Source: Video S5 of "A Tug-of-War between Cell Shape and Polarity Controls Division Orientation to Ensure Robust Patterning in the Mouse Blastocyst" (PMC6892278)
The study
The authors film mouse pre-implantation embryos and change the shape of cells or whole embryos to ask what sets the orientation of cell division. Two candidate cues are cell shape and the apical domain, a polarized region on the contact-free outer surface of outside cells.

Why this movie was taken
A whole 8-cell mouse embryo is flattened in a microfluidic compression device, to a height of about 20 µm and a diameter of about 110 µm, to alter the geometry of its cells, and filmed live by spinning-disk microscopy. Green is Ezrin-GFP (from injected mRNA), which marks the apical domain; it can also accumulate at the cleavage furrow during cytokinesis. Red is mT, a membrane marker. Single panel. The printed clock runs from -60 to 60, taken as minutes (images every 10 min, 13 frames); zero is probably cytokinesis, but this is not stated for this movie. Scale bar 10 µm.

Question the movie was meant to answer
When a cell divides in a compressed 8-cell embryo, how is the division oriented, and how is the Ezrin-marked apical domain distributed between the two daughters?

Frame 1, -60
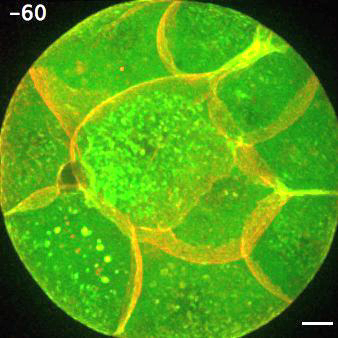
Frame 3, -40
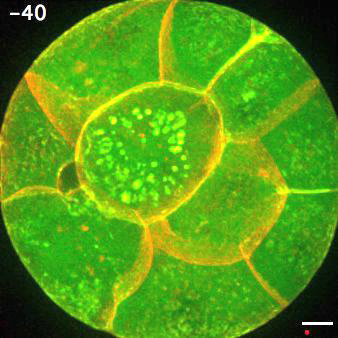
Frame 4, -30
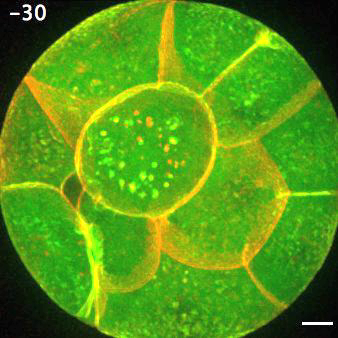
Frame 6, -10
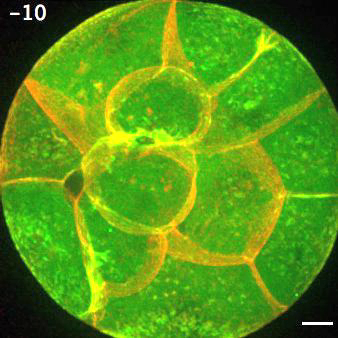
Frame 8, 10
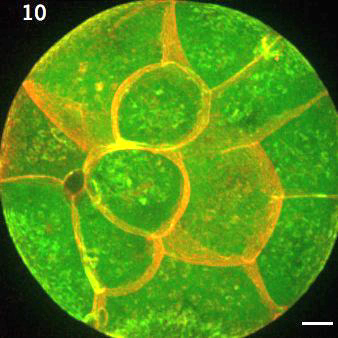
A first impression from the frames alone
Ezrin leaves apical remnants unevenly across one mitotic cell, sorting Ezrin-rich from mT-rich spots. Seen: at -30 and -20 the coarse spots are not mixed at random. Those toward the fluid gap and the future lower daughter are mostly Ezrin-rich, while those on the opposite side are mostly mT-dominated. Both kinds sit in the same cell and frame, so bleaching or a global Ezrin drop cannot easily explain the difference. Established: Ezrin binds membrane and actin in a phosphorylation-dependent way. Inference: release may cross the apical domain as a gradient, set by local kinase or phosphatase activity, contact tension or spindle position. Alternatively, the mT spots are a separate vesicle population. Medium confidence in the sorting, low in its cause.

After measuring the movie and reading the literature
Ezrin fades unevenly across one dividing cell
In 1 of 2 dividing cells seen in a flattened mouse embryo, the polarity protein Ezrin fades from membrane spots on the upper and right side while it stays in spots at the lower left; the cause is untested.

Before an outer cell of the early mouse embryo divides, its apical surface is remodelled. The central cell of this flattened embryo shows a dense Ezrin meshwork at -50 min, coarse spots at -40, and fewer at -30 and -20, before the furrow at -10. The first reader saw these last spots sorted: Ezrin-rich down and left, mT-dominated up and right.

The sorting is real in this cell, 1 of the 2 mitotic cells in view. At -40 the green/red contrast has no trend. At -30 one appears (R2 0.22, p=0.013), and at -20 it holds under every filter and threshold (R2 0.46-0.87, p<=0.009). Ezrin carries it: spot green is sorted, spot red alone is not. Ezrin texture stays in the two lower-left sectors and falls by 33-79% in the other six; red stays in six of eight sectors but also falls at the upper right, so some whole spots are lost. The direction lies between the division axis and the fluid gap, and neither can be named as the cue.

Does Ezrin leave spots whose membrane stays? The test that would settle it, z-stacks at short intervals, is not available. Among 30 bright track steps in two cells, nine lost Ezrin, eight kept it, thirteen were already poor and none gained it; a looser tracking gave 13 losses and 2 gains. The best examples are in the lower-left cell, where matching beats a rotated control. In the central cell it fails at first and is marginal later. A position test went mostly against conversion: above control in 1 of 4 frame pairs, and as many Ezrin-poor spots had a poor predecessor as a rich one, 15 each of 39. A separate pool of mT vesicles is a serious rival, perhaps mixed with true remnants.

A gradient set by spindle, contact or kinase is untested as a cause and not supported as a rule: the second cell has no clear gradient, the one other Ezrin movie does not visibly repeat it, and the daughters show no steady Ezrin inequality.

The paper passages read do not mention the spots. Figure 4C shows this embryo only at -60, 0 and 60 min, and Ezrin is quantified an hour after cytokinesis. That the apical domain reforms after this division is already stated in print. What remains as new, after a limited search that did not reach Lim et al. 2020, is the uneven, spot-level loss in one cell: a modest lead, to be tested in the original stacks of the paper's 18 compressed cells.

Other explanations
1. Separate mT vesicle population below the surface: about 35% as the main cause of the sorting. For: mT-only spots are already present at -40 near the centre; orange spots occur in non-dividing cells; some persist in the lower daughter at -10 and a yellow/orange streak follows at 0 to 10; 15 of 39 Ezrin-poor spots had a bright Ezrin-poor predecessor. Against: bright-track steps go one way, 9 losses to 0 gains; red brightness alone is not sorted.
2. Focus, tilt or depth: about 10%. For: red also falls in the upper-right quadrant. Against: bright red spots remain on the side that lost green. Whether the xy images are projections is not stated in the passages read; Figure 4C gives xz only at -60, 0, 60.
3. Patchy loss with no meaningful direction: about 30% (overlaps with the best explanation). For: one cell, the second cell shows no clear gradient.
4. Bleaching: not a cause of the pattern, since neighbouring spots in one frame differ.
5. Codec or saturation: under 5%, judged from spot size (5-6 px) and robustness to filter and threshold; not simulated.

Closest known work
Nearest opened: PMC12685296 (eLife 2025, passages). It says, citing Lim et al. 2020, that the apical domain 'reforms after the 8-16 cell stage division', and speaks of its 're-aggregation'. Same: the domain comes apart and returns around this division. Left as new: spot-level loss of Ezrin with mT left behind, and its uneven position in one cell. Lim et al. itself was not found by search and not read, so it may contain more.
PMC5300053 (Korotkevich 2017, passages): same marker and division, apical segregation, membrane enrichment read as microvilli; no spot-level loss in the passages returned.
PMC6892278 (source, opened): same movie; daughter ratio only.
PMC5062000 (review, opened): keyword search returned only a reference title on aPKC phosphorylating Ezrin.
PMC5400502 (abstract in search only, not opened): LOK phosphorylation activates ezrin.

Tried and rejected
- Gradient already present at -40: not found.
- Same gradient in the lower-left mitotic cell: absent at -60 and -50, weak at -40.
- Later Ezrin-poor positions were Ezrin-rich before: above control in 1 of 4 frame pairs.
- Spot identity in the central cell, frames 3-4: no better than a rotated control in either matching.
- Strict one-way change: holds in the bright set (9 to 0), not in the loose set (13 to 2).
- Unequal Ezrin inheritance: green texture upper/lower 2.6/2.4, 5.8/5.0, 6.2/8.8, 7.1/6.1, 5.5/9.8 at -10, 0, 10, 30, 60; no steady sign.
- Radial explanation: contrast-radius correlation 0.39, 0.30, -0.09 in frames 3-5; it could contribute at -40 and -30 but not at -20.
- mmc5 as replicate: some red-dominated spots pass threshold (7-18 per frame), but signal is elongated and dim, green returns at -20, and no two-class sorting is evident by eye.
- One script failed on syntax, rerun as a check.

